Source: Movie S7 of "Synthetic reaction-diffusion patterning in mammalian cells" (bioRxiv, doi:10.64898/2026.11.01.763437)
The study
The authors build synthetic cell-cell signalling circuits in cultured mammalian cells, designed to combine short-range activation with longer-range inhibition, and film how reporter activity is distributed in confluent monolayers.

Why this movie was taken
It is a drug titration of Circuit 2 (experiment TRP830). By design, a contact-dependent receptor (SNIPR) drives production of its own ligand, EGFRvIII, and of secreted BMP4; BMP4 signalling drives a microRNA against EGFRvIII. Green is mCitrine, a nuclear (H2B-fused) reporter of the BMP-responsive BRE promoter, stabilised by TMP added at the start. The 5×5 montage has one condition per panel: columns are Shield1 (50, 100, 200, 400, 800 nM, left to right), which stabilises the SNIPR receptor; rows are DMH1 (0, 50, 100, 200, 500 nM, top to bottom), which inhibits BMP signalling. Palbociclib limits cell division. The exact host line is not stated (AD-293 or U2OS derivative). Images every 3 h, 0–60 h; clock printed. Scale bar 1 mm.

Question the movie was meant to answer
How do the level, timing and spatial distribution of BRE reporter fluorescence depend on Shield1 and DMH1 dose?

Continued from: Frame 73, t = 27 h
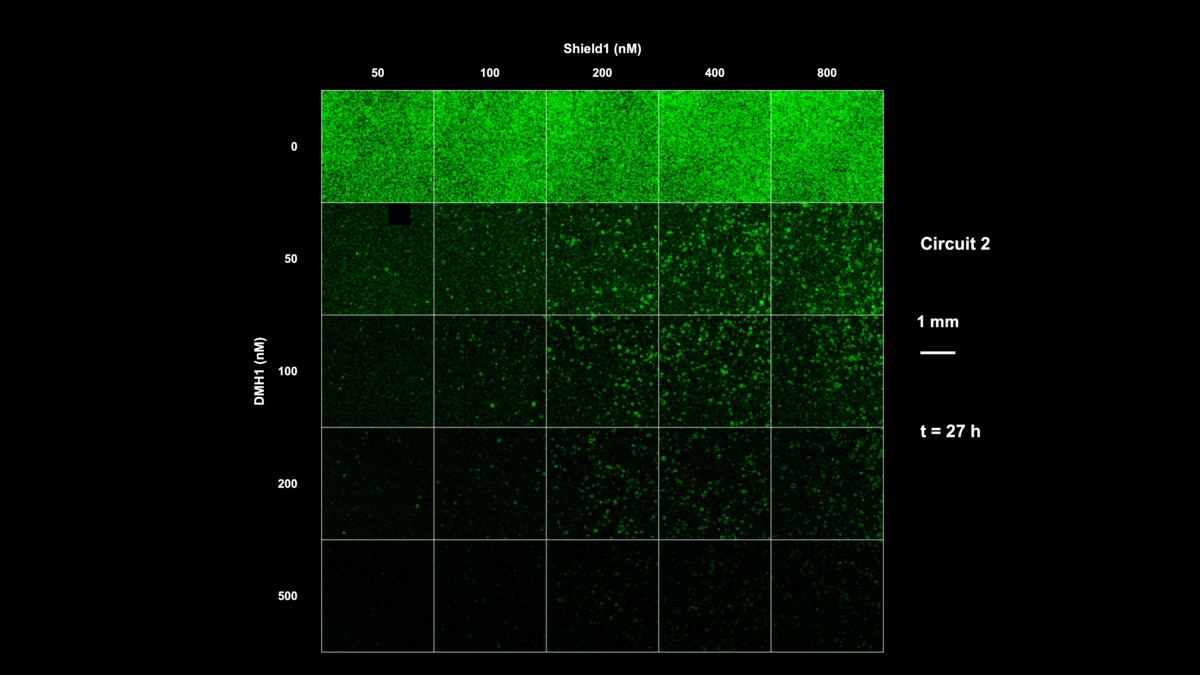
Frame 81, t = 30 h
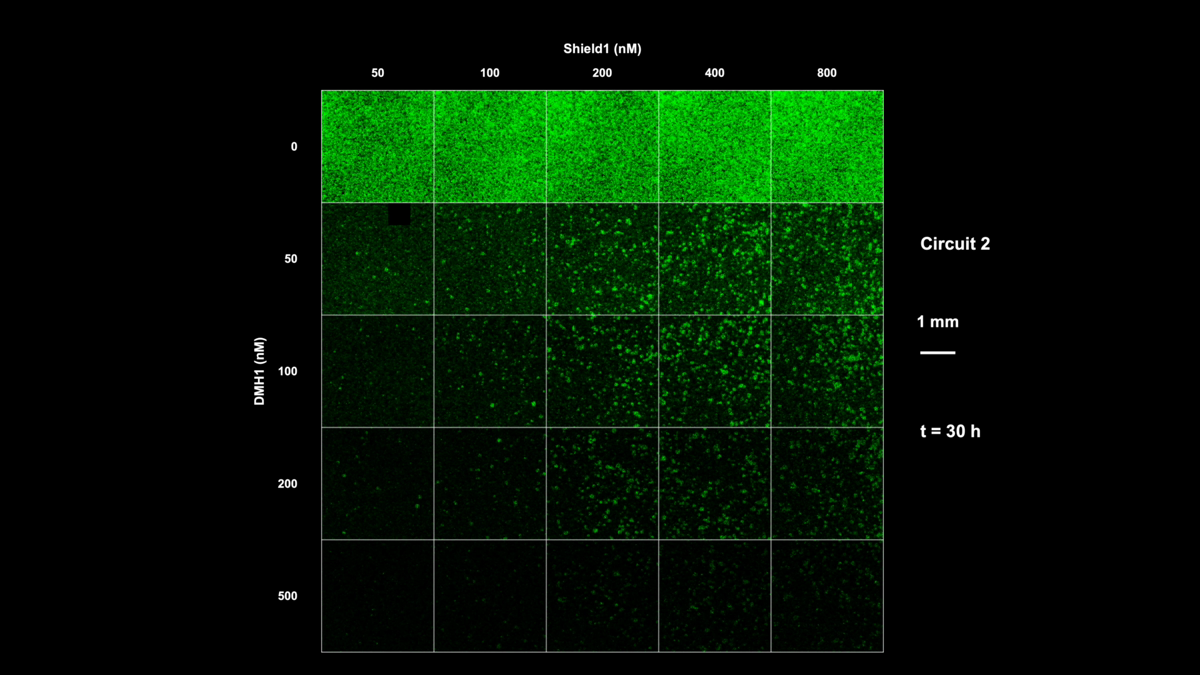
The activated cell groups are still extending their pattern. Under 50-200 nM DMH1 with 200-800 nM Shield1, well brightness rises another 7-17%, existing foci brighten and widen slightly, and about 12-20 new ones ignite per well. That is fewer than at the 18-24 h peak, perhaps because the neighbourhoods most able to cross the SNIPR-EGFRvIII threshold have already done so.

Foci now measure about 65-80 µm across at half brightness, only some 10 µm wider than at 18 h. Contact relay, if it occurs, is therefore slow. BMP-driven repression of EGFRvIII could be restraining it, but DMH1 may hide activated neighbours with weak BMP responses. Neighbouring foci are also spaced as random placement would predict, so there is no sign yet of the even spacing that strong long-range inhibition might impose.

Undrugged cells gain only about 1-2%, so synthesis and loss of reporter are coming into balance. Cells at 50 nM Shield1 under DMH1 show no net change, while faint foci at 500 nM DMH1 with 200-800 nM Shield1 continue to increase.

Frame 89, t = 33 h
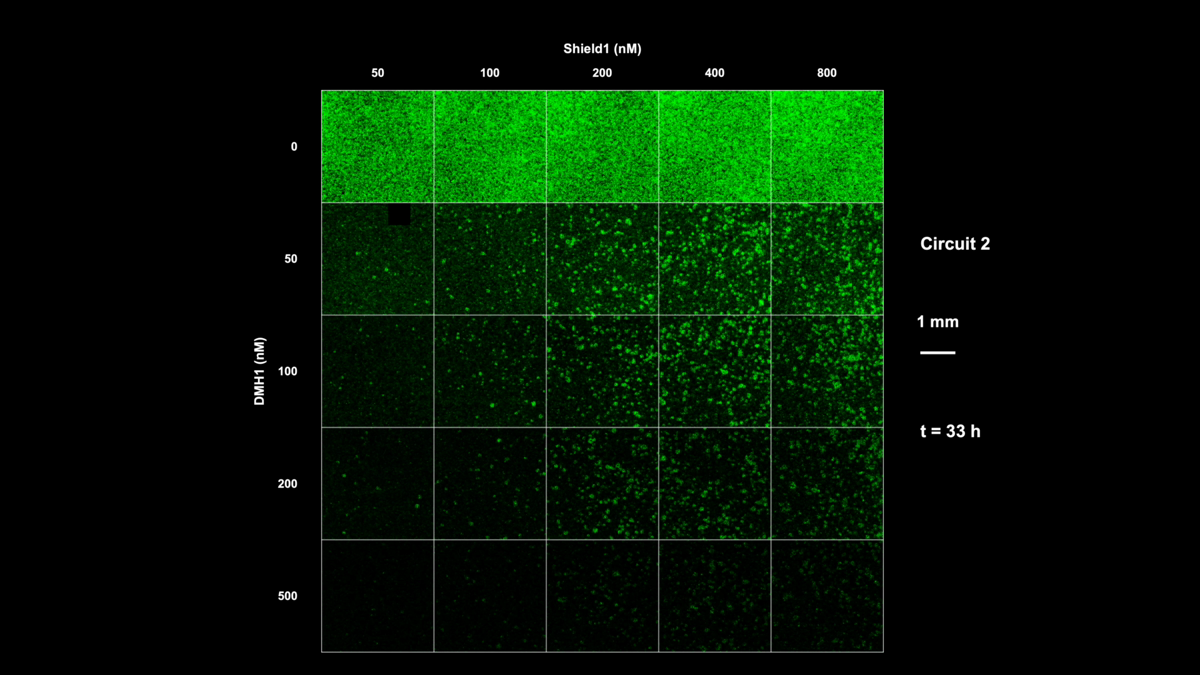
Activated cell groups are still gaining BMP response and recruiting more cells. Under 50-200 nM DMH1, H2B-mCitrine in wells at 400-800 nM Shield1 rises by about 8-18% in 3 h, existing foci brighten, and about 10-20 new ones still ignite per well. At 50 nM DMH1 with 800 nM Shield1, bright territory grows from about a fifth to a quarter of the well. Faint foci at 500 nM DMH1 rise at a similar relative rate. A gain this large means that BRE is being actively transcribed in the foci, because slow loss of a stabilised reporter could preserve signal but not add it.

A few foci, at 200 nM DMH1 among others, look ring-like with dimmer centres, close to the limit of resolution. Cells in the centre may be secreting BMP4 while responding weakly themselves, but a gap in the monolayer or piled-up cells would look similar. Most foci remain brightest at the centre, so there is no travelling wave.

Undrugged cells are close to a plateau at every Shield1 dose, and cells at 50 nM Shield1 under DMH1 do not increase.

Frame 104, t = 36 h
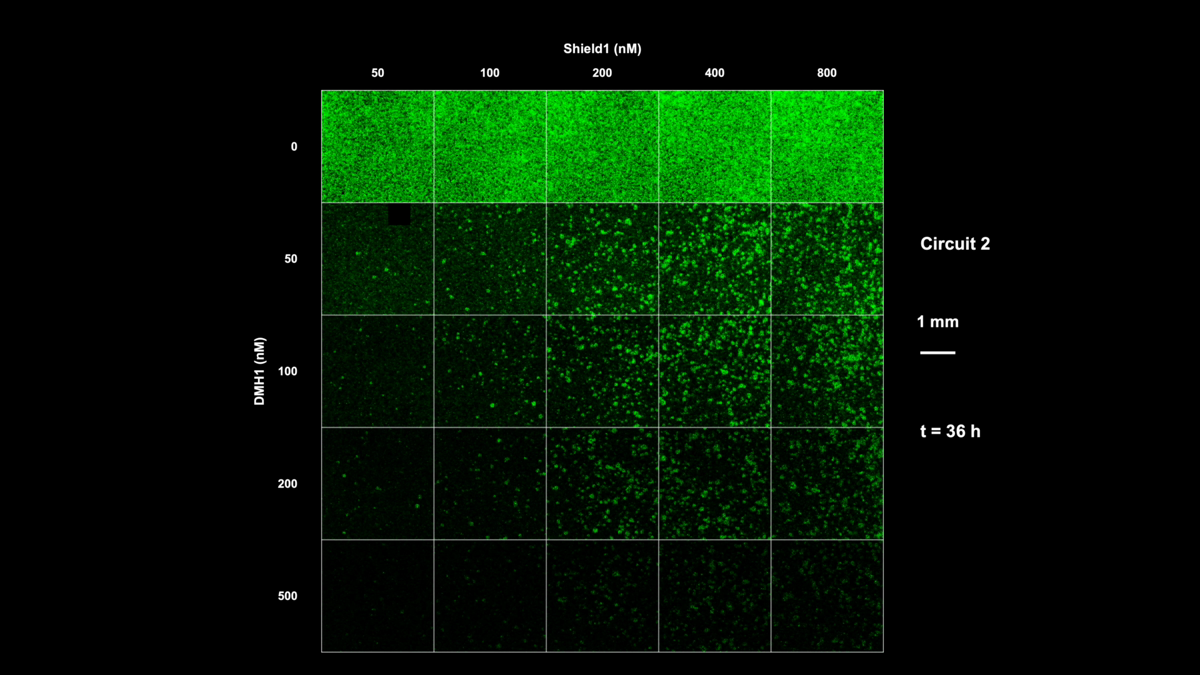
The activated groups are still growing in strength, although ignition is tapering: under 50-200 nM DMH1 with 400-800 nM Shield1, H2B-mCitrine rises another 7-14% and about ten new foci appear per well, well under half the rate at the peak. Since 24 h most of the gain has fallen within about 90 µm of focus centres, as expected if BMP4 acts most strongly around its sources. Undrugged cells have stopped gaining at 50 nM Shield1, and the weakly responding cells at 50 nM of both drugs dim slightly.

The two drugs appear to control different things. Shield1 mainly sets how many groups ignite: foci are rare at 50 nM, fewer at 100 nM and crowded from 200 nM up. DMH1 mainly sets how strongly they report: at 400 nM Shield1 each well holds roughly 120-145 foci at every DMH1 dose from 50 to 500 nM, but their brightness falls steeply with dose. This fits SNIPR abundance governing the activation threshold while DMH1 limits the BMP readout, although dim foci could still be missed.

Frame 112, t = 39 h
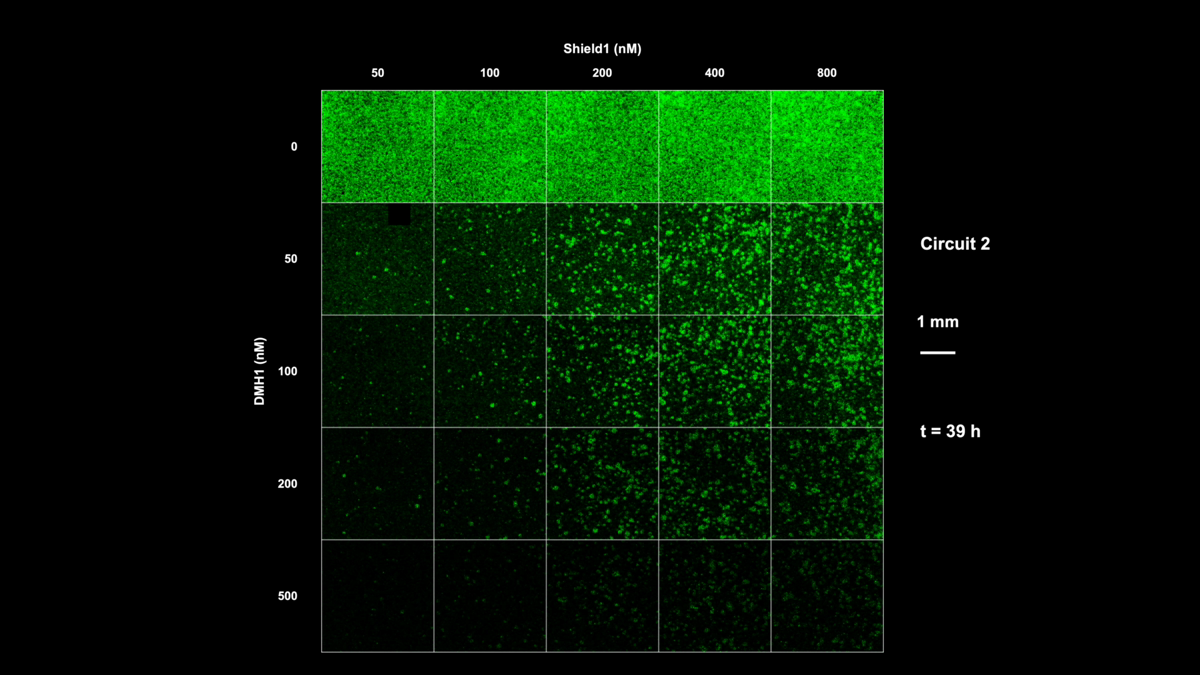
The activated cell groups go on strengthening where SNIPR is most stable: from 36 to 39 h, wells at 400-800 nM Shield1 under 50-200 nM DMH1 gain a further 6-11%, and at 50 nM DMH1 with 800 nM Shield1 the bright territory reaches about a third of the well. New ignition has dropped to a handful per well, so the gain now comes mainly from foci already lit and the cells around them. At 200 nM Shield1 and 50 nM DMH1, by contrast, the increase is almost over.

The cells between foci are informative too. They carry a low mCitrine level at 50 nM DMH1 that fades as the dose rises, and at 50 nM DMH1 it is present even at 50 nM Shield1, where foci are rare. This probably reflects a weak BMP response shared across the monolayer, on which the foci are superimposed. At 50 nM Shield1 it is now fading slightly, as are the undrugged cells, whereas at 800 nM Shield1 it is rising, so circuit-made BMP4 is probably contributing there. It could help keep EGFRvIII repressed between foci, but dim reporter alone cannot show that.

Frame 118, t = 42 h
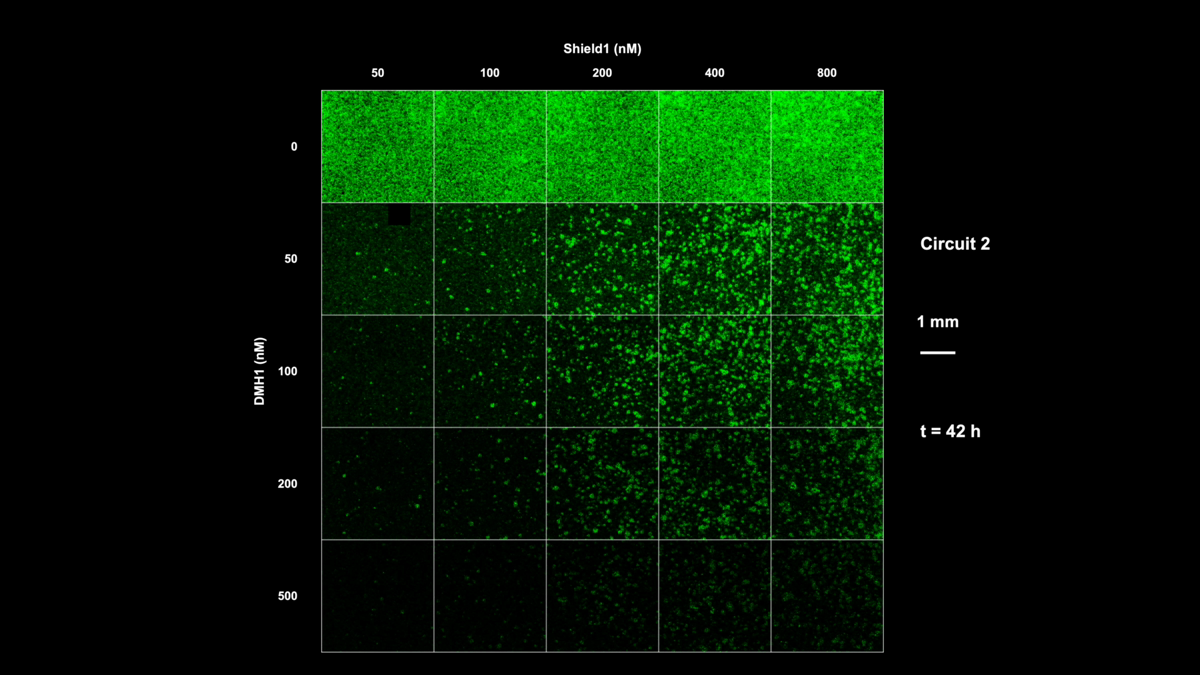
The wells are now diverging by Shield1 dose. At 400-800 nM Shield1 with 50-200 nM DMH1, activated groups still gain H2B-mCitrine, by about 3-9% in 3 h, without moving. At 200 nM Shield1 and 50-100 nM DMH1 they are nearly stationary, and at 50 nM Shield1 the monolayer is dimming, by about 5% at 50 nM DMH1. Because all wells share TMP and imaging, the dimming at low Shield1 probably means BMP-driven synthesis is falling behind reporter loss, while a more abundant SNIPR sustains it. Cells evidently mix little, so neighbours stay in contact and could keep signalling through SNIPR-EGFRvIII.

The dose pattern also bears on where the undrugged cells' BMP comes from. At 50 nM Shield1, foci are rare even at 50-100 nM DMH1, where weaker microRNA repression should favour SNIPR activation, yet the undrugged monolayer at that Shield1 dose is bright throughout. Much of its response therefore probably comes from basal or serum BMP, although DMH1 could be hiding weakly active groups. Widespread basal repression of EGFRvIII might explain the lack of undrugged foci, but the bright monolayer could also mask them.

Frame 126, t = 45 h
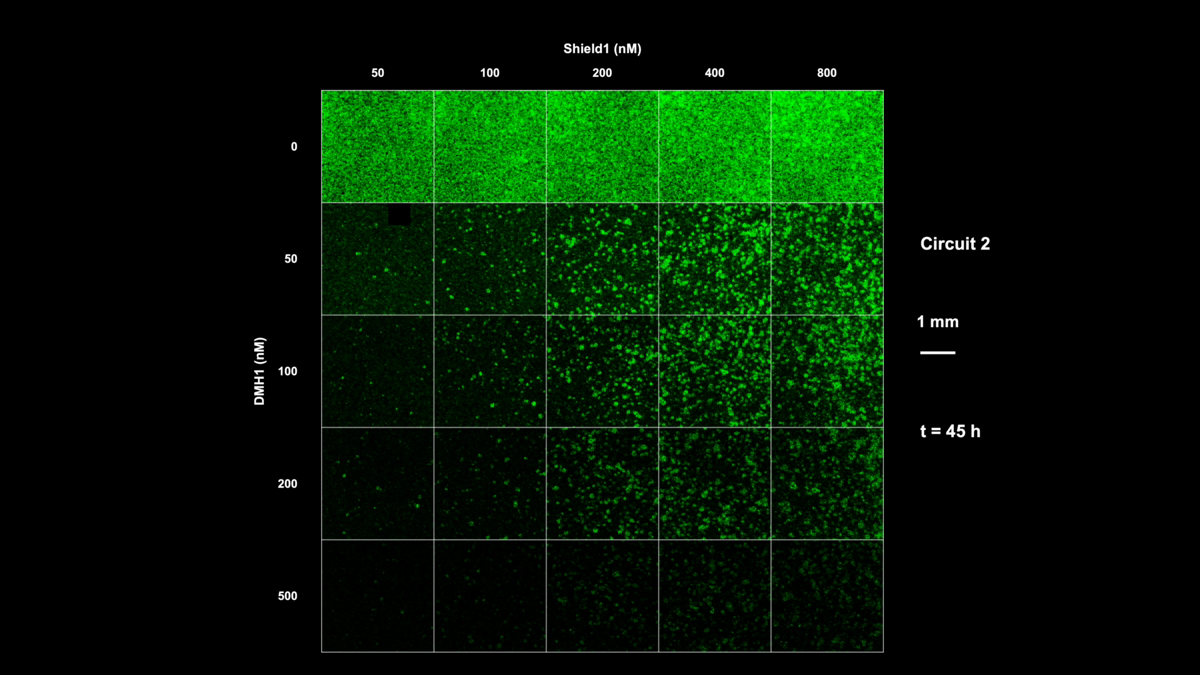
The activated groups are still enlarging at high Shield1: from 42 to 45 h, wells at 800 nM Shield1 under 50-200 nM DMH1 gain another 5-8%, and bright territory at 50 nM DMH1 reaches about 40% of the well. Foci there now measure about 80-95 µm at half brightness, and the cells between them have been brightening since 36 h, though less than the foci. At 200 nM Shield1 the foci hold steady, and undrugged cells at 50 nM Shield1 keep dimming slowly. SNIPR abundance thus appears to decide whether a focus merely persists or goes on recruiting.

The arrangement's irregularity is also informative. Foci differ in size, some touch or merge, and they crowd on one side of some wells. Their spacing at 30 h was no more even than chance, so ignition sites are probably set largely by local differences in cell contact or circuit expression rather than by strong long-range inhibition. DMH1 itself could explain this by weakening the BMP-microRNA arm. That arm may still slow the growth of each focus.

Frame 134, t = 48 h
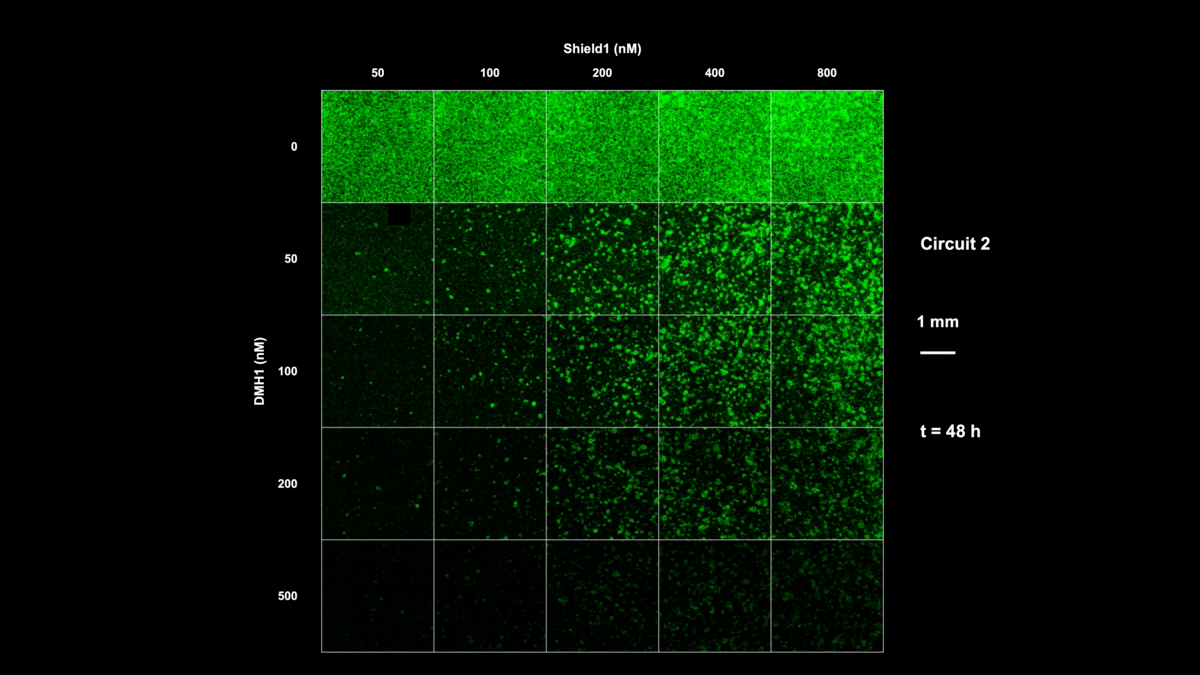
The activated groups keep filling in at high Shield1 while the low-Shield1 wells fade. From 45 to 48 h, wells at 800 nM Shield1 under 50-200 nM DMH1 gain about 5-8% more H2B-mCitrine, and neighbouring foci increasingly touch. Undrugged cells at 50-200 nM Shield1 lose about 3-4%, whereas those at 800 nM hold their level and those at 400 nM begin to look clumped, with brighter groups standing out from their neighbours.

At two days, this contrast also says something about the drugs. If DMH1 were wearing off, cells at 50 nM Shield1 should brighten as undrugged cells did over the first 12 h, but they are fading. The dose order is intact, so the block is probably still effective; in lung cancer cells, BMP receptor inhibitors including DMH1 lowered SMAD phosphorylation for at least 48 h (PMC3625205). The brightening between foci at 800 nM Shield1 is therefore more likely to reflect more circuit-made BMP4 than failing drug. Reporter still accumulates there, so TMP is probably still protecting H2B-mCitrine, and the fading elsewhere probably reflects falling BMP drive.

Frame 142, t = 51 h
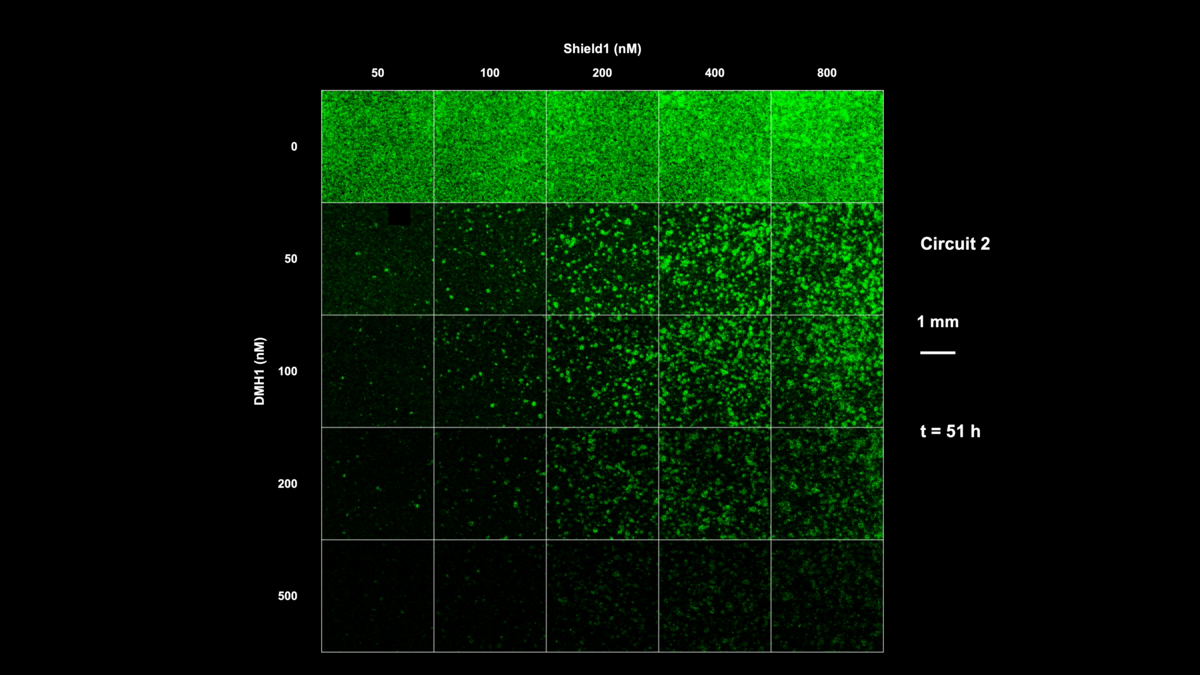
The cells beside and between foci are being recruited at high Shield1: from 48 to 51 h, wells at 800 nM Shield1 under 50-200 nM DMH1 brighten another 5-8%, and bright territory at 50 nM DMH1 approaches half the well, as foci merge with neighbours. At 400 nM Shield1 the gain is slower, about 3-4%, and at 200 nM foci are steady. Spread therefore depends on how much SNIPR survives.

Undrugged monolayers at 50-200 nM Shield1 dim by a further 2-3%. Those at 800 nM hold their level, and at 400 nM clumps of brighter cells become more distinct. The Shield1 contrast among undrugged cells, small for the first day, has widened to about 1.4-fold between 800 and 50 nM, as expected if circuit-made BMP4 sustains the response when basal drive declines.

Slow contact relay could explain the filling-in, but so could BMP4 building up around dense foci until it overcomes DMH1 in cells that are not themselves SNIPR-active. The BRE reporter alone cannot tell these apart.

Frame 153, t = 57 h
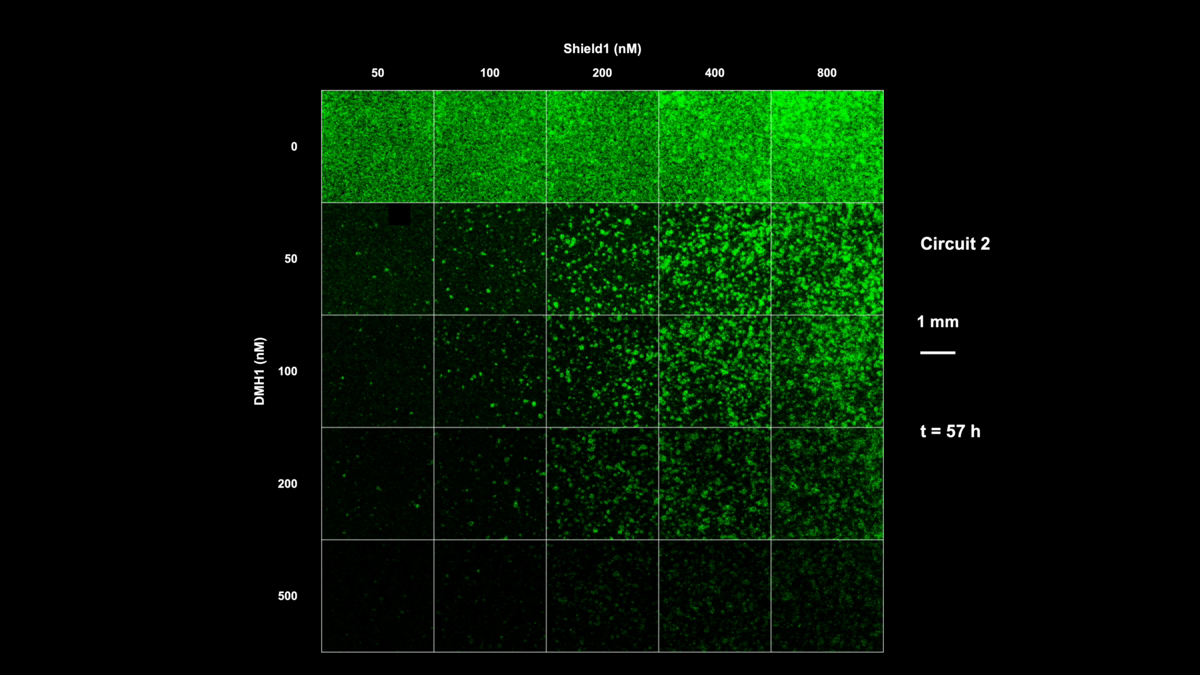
The pattern at high Shield1 is filling in faster. Over these 6 h, wells at 800 nM Shield1 brighten by about 14-18% under 50-200 nM DMH1, and bright territory at 50 nM DMH1 grows from about half to nearly 60% of the well. Since 45 h, cells lying well away from focus centres have gained as much as those on the flanks, and the centres least. That is not the mark of an advancing front: a signal shared across the well, probably circuit-made BMP4 building up, or scattered late activation, fits better than cell-by-cell relay alone.

Foci at 200 nM Shield1 stay put. Undrugged cells at 50-200 nM Shield1 dim by about 6-7% and cells at 50 nM of both drugs by about 11%, whereas undrugged cells at 800 nM gain slightly. BMP-driven synthesis is probably falling behind reporter loss wherever SNIPR is scarce.

Ignition of new foci was busiest at about 18-24 h and had largely tapered off by 39 h. Stable differences in circuit expression or cell contact may have set which groups ignited first, or BMP-induced microRNA may have suppressed later attempts.

